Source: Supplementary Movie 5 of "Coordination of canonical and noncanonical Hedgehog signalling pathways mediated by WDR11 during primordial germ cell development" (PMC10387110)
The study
The authors ask what WDR11, a gene linked to Kallmann syndrome (delayed puberty and infertility), does in primordial germ cells (PGCs, the precursors of eggs and sperm) and in the somatic cells around them, using mouse embryos, cultured cells and co-cultures.

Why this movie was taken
It is one of a set in which PGCs are filmed on feeder layers of different genotypes. Cells from the genital ridges of E10.5 StellaGFP embryos, wild type for Wdr11, were plated on mouse NIH3T3/Cas9 fibroblasts edited to carry Wdr11-MT, the mouse version of a patient variant (human p.Pro537Leu). The feeder was treated with mitomycin C so that it does not divide. Green is GFP driven by the Stella promoter, which marks PGCs; the grey background appears to be transmitted light. Single panel, confocal microscope, 37 °C. Frames are stated to be 15 min apart; the paper gives the duration as 10 h in one place and 16 h in another. No clock or scale bar.

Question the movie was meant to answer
How do wild-type PGCs behave and move on a feeder layer carrying this Wdr11 variant?

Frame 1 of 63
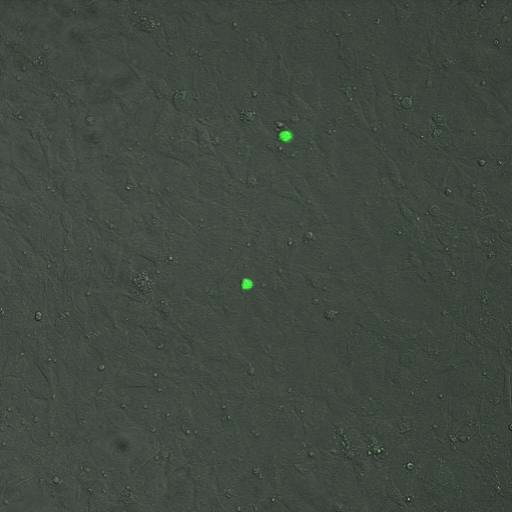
Two wild-type primordial germ cells sit far apart on a continuous sheet of Wdr11-variant fibroblasts. Both express Stella-driven GFP strongly, which sets them apart from the unlabelled feeder. In the embryo, PGCs at about E10.5 are reaching the genital ridges after crawling through the hindgut and its mesentery. Other work shows that somatic neighbours support this journey with KIT ligand, which sustains survival and motility, and with the chemoattractant CXCL12, read through CXCR4. WDR11 is needed for primary cilia and Hedgehog signalling [PMC5797970]. PGCs mostly lack cilia but crawl faster when Hedgehog signalling is raised, and NIH3T3 cells without Wdr11 are reported not to secrete Sonic hedgehog [PMC7181751], so the variant could change what the feeder supplies. Because only the feeder carries the edit, the experiment probes a non-cell-autonomous effect, although a control feeder is needed to attribute any behaviour to the variant.

For now, both PGCs are compact and nearly round, with no clear protrusion and no sign yet of polarity. One lies nearer the middle of the field; the other lies against small granular bodies, probably debris or dying cells. The fibroblasts are flat and elongated, as expected of an attached, mitotically arrested layer. Other unlabelled round or granular cells could also be genital-ridge somatic cells plated with the PGCs; their faint glow is more likely autofluorescence than Stella expression. One frame cannot show whether either PGC is motile.

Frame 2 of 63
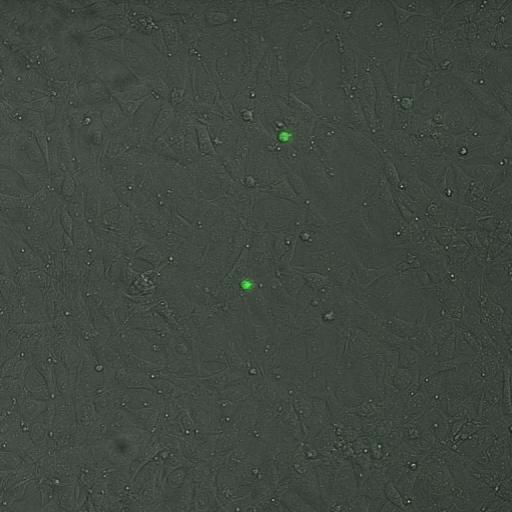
Neither PGC has travelled over this first interval: each keeps its place relative to neighbouring debris and feeder cells. PGCs filmed in embryo slices typically crawl around ten micrometres an hour, so one 15-minute step would carry them less than about a cell diameter, and a pause this short does not show that the variant feeder holds them still.

The PGC nearer the middle stays nearly round. The PGC beside the debris now has a brighter, off-centre body with a dimmer rim on one side. That could be a small bleb or flattened edge, but it does not yet count as a protrusion. GFP is dimmer in both cells, but the focal plane has shifted, since the fibroblasts' spindle and polygonal outlines are sharper and most granular cells' faint glow has faded too. Loss of Stella-promoter activity is therefore unlikely, especially as GFP is long-lived.

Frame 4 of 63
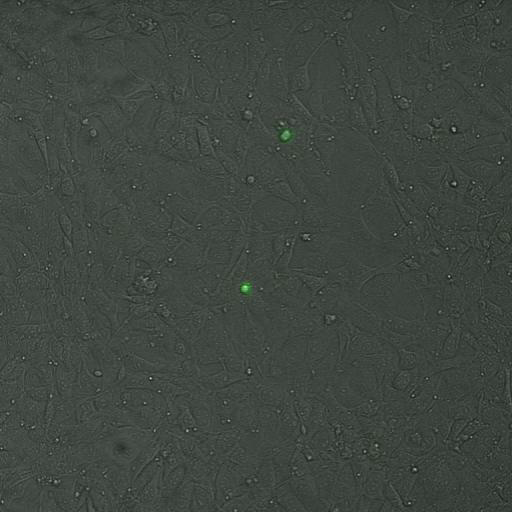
Both PGCs remain essentially in place on the variant feeder, changing outline more than position over about 30 minutes. The PGC nearer the middle has shifted by roughly a third of its diameter, mostly in the second half of the interval. This is little more than the movement of nearby granular cells, so it is not yet clear migration; carriage on the feeder or a small stage shift could explain it.

The PGC beside the debris has not moved, but its bright core is now oval, with a dim rim around most of it. That weakens my earlier suggestion of a one-sided bleb or flattened edge. Cortical actomyosin may be reshaping the cell without enough traction to move it, though continuing focus change could also produce the rim and the lower GFP signal. Farther away, unlabelled refractile bodies move more than either PGC, probably as loosely attached debris, so displacement alone does not show active crawling here.

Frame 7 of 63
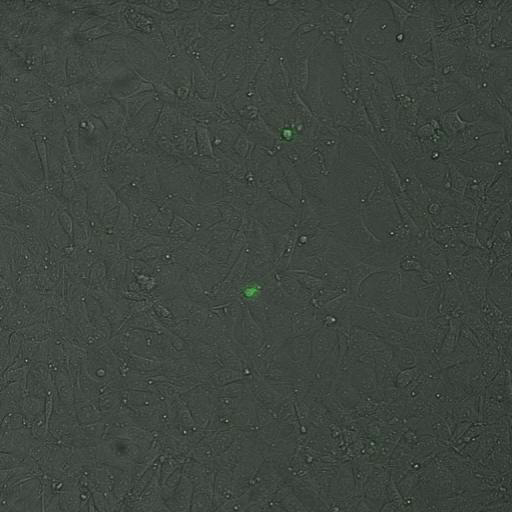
The PGC nearer the middle now shows its first convincing sign of active motility: it shifts by roughly half a cell diameter over about 45 minutes, while nearby granular bodies hardly follow. It stays put at first, moves in the middle of the interval, then spreads into an irregular, elongated shape. Local cortical contraction and bleb- or actin-driven extension probably underlie this, with some grip on the variant fibroblasts. Its leading side now reaches a small granule that was previously separate, so the apparent tip may be partly that granule rather than a protrusion. The lower peak GFP signal fits a flatter cell, though focus could contribute.

The PGC beside the debris stays in place as a compact, refractile body, while the adjacent granular bodies rearrange around it. Its GFP is weaker relative to the other PGC. It may be out of focus, or declining and leaking GFP, but there is no visible fragmentation to establish death.

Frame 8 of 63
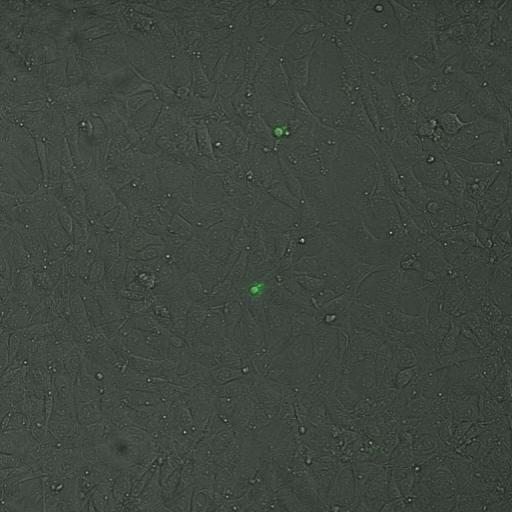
Both PGCs move over this interval, in different ways and directions, so stage drift cannot explain it, and nearby feeder landmarks hardly shift. The PGC nearer the middle advances about a third to half a diameter toward the side it had already extended, until its GFP-filled front lies against or over the small granule it reached before. The granule itself keeps its place, so the bead-like tip is probably that granule wrapped or overlapped by the cell edge rather than a bleb in its own right. Local cortical contraction and actin-driven extension probably carry the body up to it.

The PGC beside the debris makes its first clear displacement, over half a diameter and mostly sideways relative to the other PGC, yet it stays round with no leading protrusion. Adjacent granules shift the same way but less, so the cell may be dragging attached debris, or a feeder cell beneath may be carrying them all. Its compact, well-defined GFP-positive body weakens my earlier suggestion of decline and leakage.

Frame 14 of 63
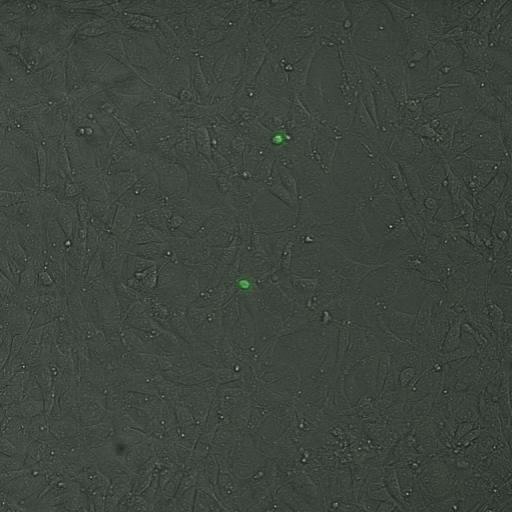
The PGC nearer the middle keeps moving but changes direction, which suggests exploratory rather than steadily guided migration. It travels about one cell diameter over roughly 90 minutes while neighbouring fibroblasts hold their places. It first backs off from the granule it had reached, and that granule reappears within about 30 minutes as a separate, GFP-free body in its old place. The cell's front there was therefore transient and gained no lasting hold. The body heads away from it, steps partly back and moves off again. Shifting cortical contractility could produce such reversals, and nothing here ties them to the feeder variant.

The other PGC creeps about half a diameter toward its neighbour, nearly at right angles to its last, sideways displacement. It stays compact, and a small granule swings around its flank without separating, so the granule probably adheres to it. Without a visible front, being pulled by the feeder remains as plausible as weak crawling. Both PGCs retain clear Stella-GFP and intact bodies, so neither shows signs of dying.

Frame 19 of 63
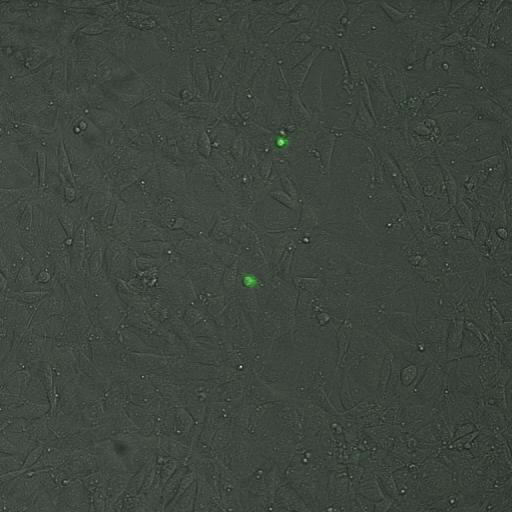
The PGC nearer the middle is probing more than travelling: it nets only about half a diameter over roughly 75 minutes, mostly in an early step with brief elongation. Later it pushes out a narrow GFP-filled process about one cell diameter long, which appears and is gone again between successive 15-minute time points. The process reaches ground the body had not occupied, so it is a new extension rather than a trailing tail. Actin polymerisation or cortical pressure probably drives it, and actomyosin pulls it back. The body afterwards rounds up and shifts only slightly that way, so the process probably gained little lasting grip. Whether the variant feeder weakens adhesion or guidance cannot be judged without a control.

The other PGC rounds up almost in place while attached granules swing around its flank. Its centre becomes a small bright core, both in GFP and in transmitted light, where it turns more refractile than before. The surrounding feeder keeps its sharpness, so rounding or shrinkage of the cell explains this better than a focus change. Contraction in a living cell and early shrinkage before death both remain possible; no fragmentation of the GFP-positive body is visible.

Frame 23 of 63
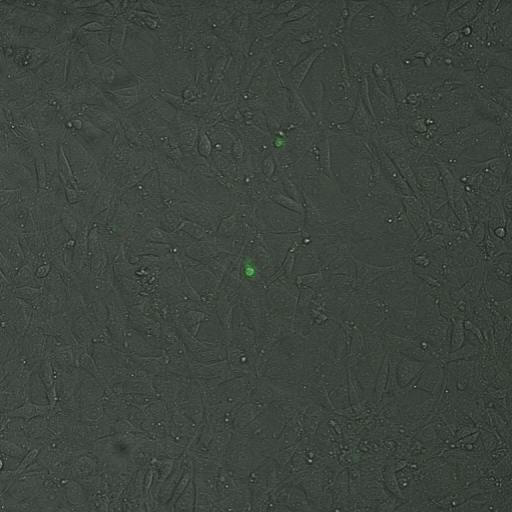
The PGC nearer the middle tries one direction and then commits to another, strengthening the view that it is exploring. It first sends a GFP-filled lobe away from the other PGC, nearly a cell diameter long, while its body stays put. The lobe then draws into an elongated body and is gone within about 30 minutes. Over the last half hour the body moves nearly a whole diameter toward the other PGC, with a faint process on that side, while feeder landmarks barely shift. Cortical contractility and actin were probably repolarised after the first lobe failed to hold, but a CXCL12-like cue from the feeder is only a guess.

The other PGC changes abruptly while staying almost in place. Within one 15-minute step it loses about half its GFP and, at the same time, most of the refractility that made its core stand out in transmitted light, leaving a pale outline. Granules beside it stay sharp, so defocus is unlikely, and stable GFP would not fade that fast through promoter silencing. After its earlier rounding, damage to the membrane with partial leakage is a good candidate; sudden flattening or slipping beneath a feeder cell could look similar. The absence of fragments leaves death unproven.

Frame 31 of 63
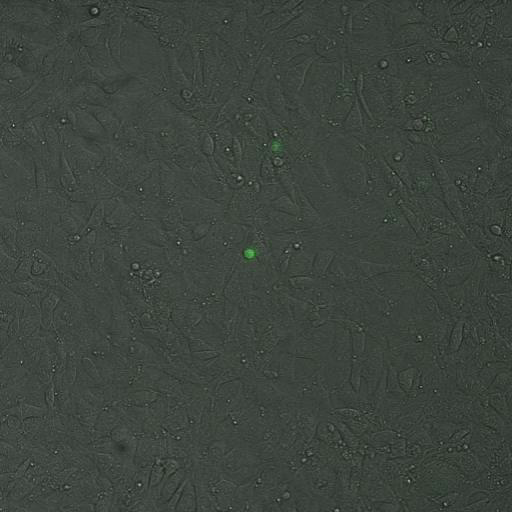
The PGC nearer the middle now shifts from probing to its most persistent crawl so far. Continuing the move it had just begun, its body covers a little over one and a half cell diameters toward the other PGC in the first 105 minutes. It repeatedly extends GFP-filled lobes on or oblique to its leading side, once with a second process out to the side, elongates, and brings its body forward. That order suggests protrusion, grip and actomyosin-driven body movement, so at least some protrusions on this variant feeder gain traction. If the cell is about 12 µm wide, its speed is near that of PGCs in embryo slices. By the end the front lobe is gone and the cell is round, about a third of a diameter back from its furthest advance. It has paused, and one straight run does not establish chemoattraction.

The other PGC stays dim, diffuse and nearly invisible in transmitted light, and drifts about a third of a diameter, while an unlabelled round body, perhaps a loose or rounding cell, appears beside it. Its lasting GFP shows that it did not empty completely, so a leaky but not fully lysed cell and a cell flattened on or under the feeder both remain possible; the sharp feeder around it argues against defocus.

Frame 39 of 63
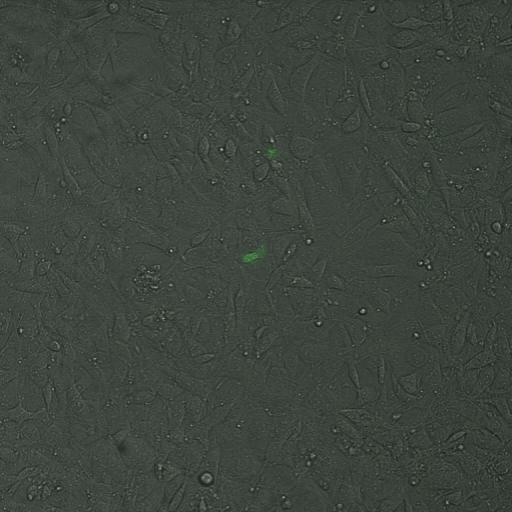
The PGC nearer the middle ends its run toward the other PGC. It stays compact for about 75 minutes, slipping back roughly half a diameter past stable feeder landmarks, so attraction by its neighbour now looks less likely. A small, barely labelled body touches its flank only briefly and could be a bleb or loose debris.

Within the next 45 minutes the PGC spreads to nearly twice its round diameter. Its rear edge stays nearly in place while a dim, GFP-filled front reaches sideways and then obliquely toward the other PGC. This is extension without net crawling yet, probably a change from high cortical tension to actin-driven spreading with feeder grip. Peak GFP drops but the total over the cell does not, so flattening rather than reporter loss explains its lower brightness.

The other PGC remains dim and creeps about half a diameter toward its neighbour; its lasting signal still argues against abrupt complete lysis. The unlabelled round body beside it gives way to oval outlines, probably a cell settling and spreading; division is not established.

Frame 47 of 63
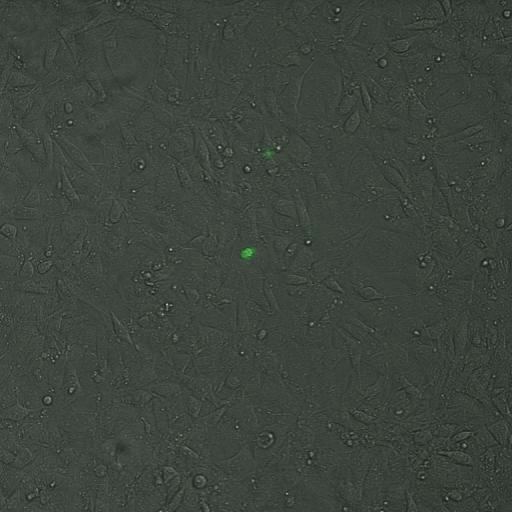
The PGC nearer the middle abandons its spread front and returns to local probing, so its last extension did not lead into a new run. Within about 15 minutes the front collapses toward the rear, which stays in place, suggesting that the front gripped the variant feeder more weakly than the rear and that actomyosin pulled it in. GFP brightens as the cell rounds, supporting flattening rather than reporter loss as the cause of its earlier dimness.

A short lobe then points away from the other PGC and is gone by the next time points, the body shifts sideways, and it finally edges back toward its neighbour. Over two hours it nets only about a third to half a diameter, so contractility is cycling without stable polarity. A feeder defect remains only one explanation.

The other PGC stays dim and nearly stationary, its lasting GFP still not proving health. An unlabelled refractile body comes to rest nearby, moving faster than either PGC, probably as a loose cell or debris.

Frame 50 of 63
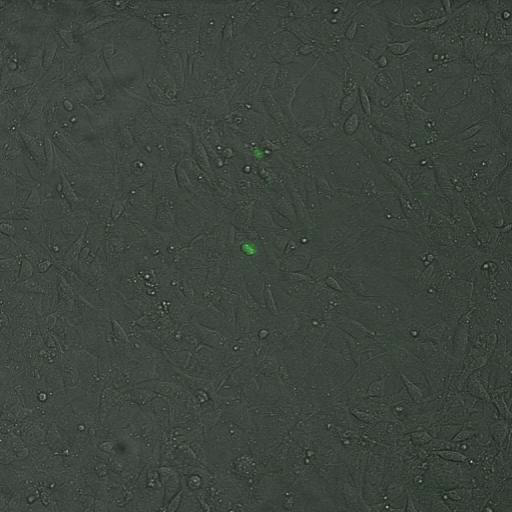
The dimmer PGC, nearly stationary over the previous two hours, becomes the more mobile of the two. It shifts roughly three-quarters of a diameter, mostly sideways relative to its neighbour, while nearby spindle-shaped fibroblasts hold their places. Nearly all of this happens in the first 30 minutes, and then it stops. Small granules on both its flanks travel with it. No clear front leads the move, so weak crawling and being carried by a feeder cell beneath both remain possible, and movement alone does not show that it is healthy. Its GFP dips and then ends slightly brighter and more compact, which favours changes in cell thickness over steady leakage during this interval.

The brighter PGC creeps about a third of a diameter toward its neighbour and slows toward the end. It rounds up, then elongates along a nearly perpendicular axis without a distinct lobe. Its cortex is probably still reorganising actomyosin without settling on a front; this does not revive the case for attraction.

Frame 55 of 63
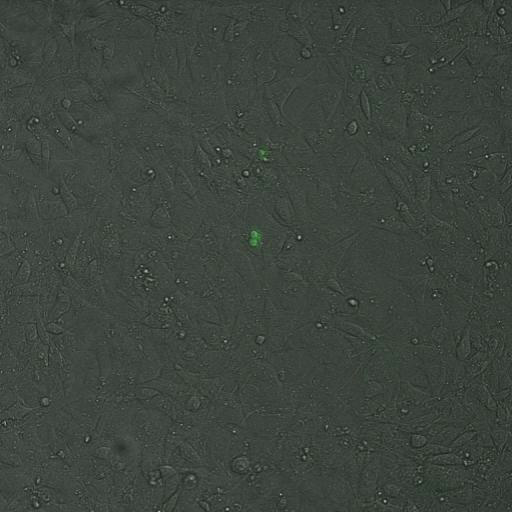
The brighter PGC resumes crawling, advancing nearly one diameter toward its neighbour over about 75 minutes while nearby fibroblasts hold their places. It first extends a dim, GFP-filled lobe away from its neighbour, but the lobe is gone by the next time point and the body moves the opposite way. The lobe was therefore a failed front or a retracting tail. The cell then compacts, spreads irregularly and ends with two rounded, GFP-bright lobes inside a dim rim. Cortical constriction or blebbing probably shapes these; early cytokinesis is possible, but two separate cells are not visible.

The dimmer PGC holds still at first, while a granule swings round its flank, then shifts about a third of a diameter sideways in the last 30 minutes. Its GFP is briefly compact and brighter early on, then spreads into a dimmer, patchy body of about its former width. Flattening after a short contraction would explain this, and slow decline remains possible; no fragmentation is clear. Neither cell's behaviour can yet be assigned to the feeder variant.

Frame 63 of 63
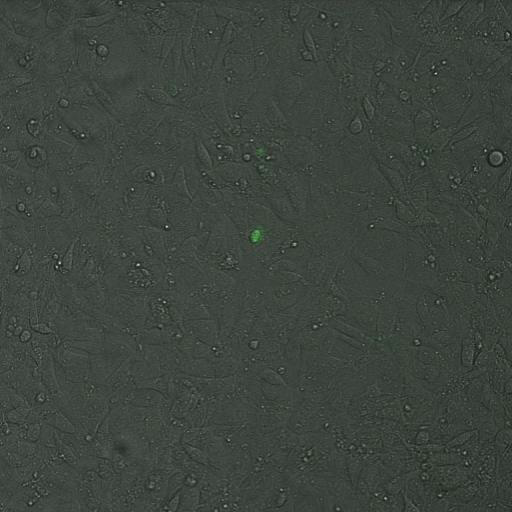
The brighter PGC returns to probing, with almost no net movement over the last two hours. Its two lobes merge into a single oval within one 15-minute step, so they were probably blebs or a passing constriction, and early cytokinesis is now unlikely. The cell backs away from its neighbour by about a third of a diameter while alternately compacting and elongating, and puts out a short GFP-filled point on that side. It then becomes briefly two-lobed again before returning to a single oval and moving back. Its cortex is probably still cycling between protrusion and actomyosin contraction without holding a front.

The dimmer PGC stays in place and loses roughly 40% of its remaining GFP, mostly in one step about 30 to 45 minutes before the end, leaving a faint haze among granules. The brighter PGC dims by about a quarter at the same step, so part of this may be optical, but it partly recovers and the dim cell hardly does. Further leakage or death therefore looks more likely, without clear fragmentation.

Across roughly 15.5 hours of 15-minute steps, this variant feeder has permitted protrusion and bouts of crawling in one PGC. Whether it reduces persistence or survival needs the wild-type feeder and more cells.

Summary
Wild-type PGCs crawl by pushing out a protrusion, gripping their surroundings and drawing the body forward, probably with actomyosin. Here the Wdr11-variant fibroblasts provide that surface. Two Stella-GFP PGCs start compact, and 15-minute steps put the whole movie at about 15.5 h. The brighter one first moves convincingly by about 1.5 h (frame 7), then alternates probing with crawling. It extends lobes and thin processes that mostly retract within one or two time points. Its longest run covers about two and a half diameters between 5 and 7.25 h (frames 21–30). A broad front collapses within one step after 9.5 h (frames 39–40), another advance follows at 12.25–13.5 h, and it ends in near-stationary probing. Its net displacement is about four diameters. The other PGC rounds into a refractile core, then between 5 and 5.25 h (frames 21–22) loses about half its GFP and most of its refractility at once, and never regains them. It shows no clear front. It nets a little under two diameters in small steps, possibly carried by the feeder, and fades further near the end, so it may be damaged or dying. Neither visibly divides.

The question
The movie answers this partly. On this variant feeder, one wild-type PGC can polarise, protrude and crawl, most clearly in frames 7–8, 21–30 and 50–55. Its movement is intermittent: fronts often fail, direction reverses, and long pauses follow (frames 14–20, 31–47 and 55–63). If the cell is about 12 µm wide, its best run reaches roughly 13–14 µm/h, but its net rate over the movie is only about 3 µm/h. The second PGC barely moves and may be declining (frames 22 and 61–63). The companion wild-type-feeder movie gives no hint that the variant slows PGCs: its three cells net only about one to two diameters each, and one of them fades from view before the end. Two or three cells per feeder, with large differences between cells on the same feeder, cannot show whether the variant slows, misdirects or harms PGCs, and there is no scale bar.

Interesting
The brighter PGC often retracts a lobe and then moves the other way (frames 19–23 and 50–55). Protrusion may be easy and lasting grip the limiting step. I am moderately sure of the pattern, not its cause. Faster imaging with membrane and F-actin reporters, plus traction or integrin-blocking assays on both feeders, would test it.

The two PGCs end a little over half as far apart as they began; the brighter cell does most of this and the other adds a little (frames 1 and 63). This could reflect mutual attraction, feeder alignment or chance, and the reversals make attraction weak. Tracking many pairs against randomised tracks, with CXCR4 or KIT inhibitors, would separate these.

The dimmer PGC loses GFP and refractility together in one step while granules beside it stay sharp (frames 21–22), which defocus does not explain. Membrane damage after shrinkage fits best, but GFP persisting for another ten hours is odd for a lysed cell, so flattening or slipping under the feeder stays open. Because a PGC also fades on the wild-type feeder, dissociation or culture stress is as likely a cause as the variant. Z-stacks with a viability dye and caspase reporter would tell, and added KIT ligand would test rescue.

